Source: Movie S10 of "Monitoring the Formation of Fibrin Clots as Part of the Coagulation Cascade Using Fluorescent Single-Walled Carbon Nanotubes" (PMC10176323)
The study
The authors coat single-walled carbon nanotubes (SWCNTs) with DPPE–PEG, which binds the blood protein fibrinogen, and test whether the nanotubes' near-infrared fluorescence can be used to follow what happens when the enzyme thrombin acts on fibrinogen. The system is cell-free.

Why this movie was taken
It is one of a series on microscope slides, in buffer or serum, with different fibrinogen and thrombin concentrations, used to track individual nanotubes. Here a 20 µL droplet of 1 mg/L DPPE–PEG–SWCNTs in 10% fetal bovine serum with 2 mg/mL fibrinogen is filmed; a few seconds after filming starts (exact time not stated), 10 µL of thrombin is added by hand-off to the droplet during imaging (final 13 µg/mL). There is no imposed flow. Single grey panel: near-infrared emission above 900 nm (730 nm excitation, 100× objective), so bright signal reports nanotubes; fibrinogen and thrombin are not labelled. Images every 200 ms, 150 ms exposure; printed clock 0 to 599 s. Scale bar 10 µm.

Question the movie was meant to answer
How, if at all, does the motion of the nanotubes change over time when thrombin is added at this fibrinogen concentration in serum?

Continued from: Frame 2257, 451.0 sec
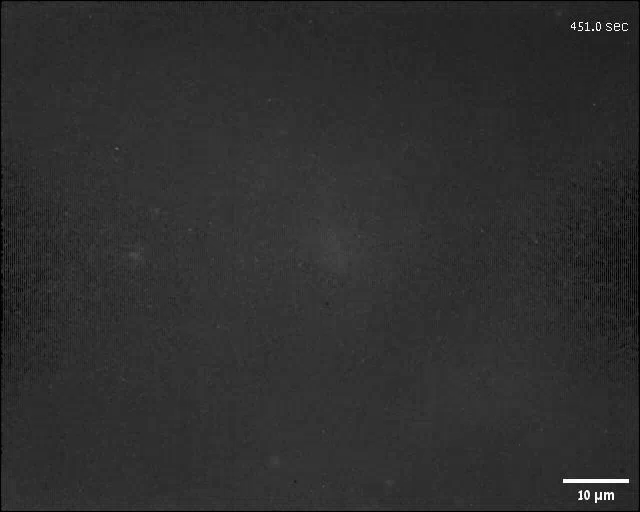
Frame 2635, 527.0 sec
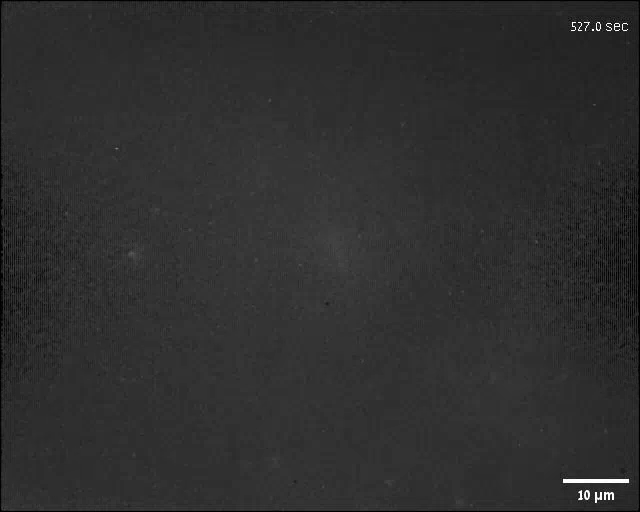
Some holds strengthen and the oldest one ends, while single nanotubes still move freely, so any fibrin network is sparse and there is no late, field-wide change. The left nanotube is in focus almost continuously and brighter than before, without moving sideways by more than about 0.3 µm. Its sideways scatter has not tightened, so it probably rests nearer focus rather than on a stiffer anchor. The ones above it and to the right of the lower nanotube stay in place and brighten too. The lower nanotube fades steadily and is lost at about 500 s. As the others brighten meanwhile, it has probably tilted, moved in depth or come loose, although a slow tilt of the focal plane could contribute.

Mobile nanotubes still cross focus. At the left edge one moves up to about 3 µm per second at 460–462 s. Near the right edge one steps about 2 and then 3 µm at 466–468 s. In the lower right, a bright nanotube appears at 509 s, another spot near the same place at 513 s, and others several micrometres away at 515–517 s. The liquid between the held nanotubes is therefore not arrested, at least within reach of the focal plane.

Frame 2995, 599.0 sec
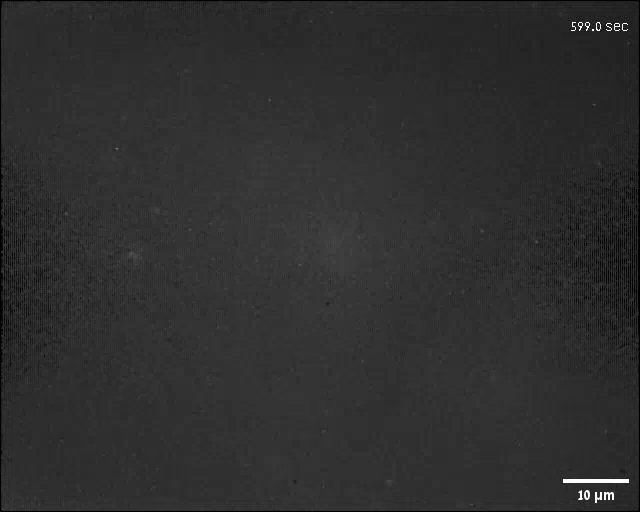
The system ends with a few nanotubes firmly held, some still moving, and no late, field-wide gelation step. Over these last 72 s the left nanotube stays within about 0.3 µm, and the one above it and the one in the lower part of the field keep their places. A further nanotube is caught in the upper left at 535 s: absent a second before, it then holds its place, though fainter for a time after 575 s, to the end. The lower nanotube does not return. Similarly coated nanotubes are photostable over several minutes (PMC5707610), so it has probably left focus or come loose rather than bleached.

Mobile nanotubes are rare but present: one in the upper left moves about 3 µm between 580 and 581 s, and another appears below the centre-left at 592 s. Motion has therefore not stopped everywhere. Overall, rapid turnover in the first 22 s gives way to a few persistent signals and far fewer visitors. That fits thrombin building a sparse, porous fibrin network, but adhesion to the glass and fewer nanotubes in focus could produce the same pattern. A thrombin-free control, or labelled fibrin, would be needed to decide.

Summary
Thrombin is known to clip fibrinogen into fibrin, which assembles into protofibrils, fibres and a gel. Fibrin is unlabelled here, so any gel must be inferred from the motion of nanotubes whose coating binds fibrinogen. From 0 to 22 s the nanotubes turned over within about a second, as expected in liquid. The background rose by about 6% at 22 s, then fell by about 60% at 23 s and stayed low. Other movies of the series darken at the same stage, so this probably marks the handling around thrombin addition, not chemistry; a bright nanotube at 24 s showed that emission was not generally quenched. Between 33 and 41 s three nanotubes began to be held. The two clearest were near the lower edge and near the right edge. The right-edge one loosened after about 98 s. The lower one shifted by about 1 µm between 115 and 155 s, was then held to about 0.05 µm, and was lost at about 500 s. Others were caught singly at about 196, 207, 266, 305, 344 and 535 s. Mobile nanotubes, increasingly rare, still crossed focus as late as 592 s. A sparse, porous fibrin network fits, but so does adhesion to the glass.

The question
The movie answers this partly. Motion changed from rapid turnover to a mixture of a few confined nanotubes and rare mobile ones. Clear unheld spots fell from about 13 per frame before 22 s to about 4 at 30–40 s, 1 at 60–80 s and 0.1–0.4 after 150 s. Held nanotubes wandered by 0.05–0.4 µm instead of several micrometres. There was no field-wide arrest: nanotubes still moved 2–3 µm within a second at 359–360, 466–468 and 580–581 s. The timing, with first holds 10–17 s after the probable addition, suggests a thrombin effect. So few nanotubes, possible dilution or settling, and the lack of a thrombin-free control leave the cause open.

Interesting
First, holding began in a burst at 33–41 s and then continued one nanotube at a time to 535 s. An early burst fits a high thrombin dose. The long tail could reflect slow mixing, inhibition by serum, or chance encounters with fibres or glass. Confidence is low. Premixed and layered droplets with labelled fibrinogen would test this.

Second, the lower nanotube's hold tightened in steps: about 0.4 µm at 48–60 s, 0.15–0.2 µm to 115 s, a loose spell with a 1 µm shift, then about 0.05 µm from 168 s. Fibre thickening or added bonds could do this, with low to moderate confidence, since a second nanotube may have replaced the first. Continuous tracking at full frame rate, with and without factor XIIIa crosslinking, would show whether fibrin stiffness sets the movement.

Third, holding was reversible. The left-edge nanotube left after about 40 s and the lower one faded by about 500 s, while the left one flickered for minutes almost without moving sideways and then brightened. Detachment, movement in depth or fibrin rearrangement could each explain this; confidence is low. Imaging in depth would separate these, and plasmin inhibitors would test whether serum proteases cut fibrin.

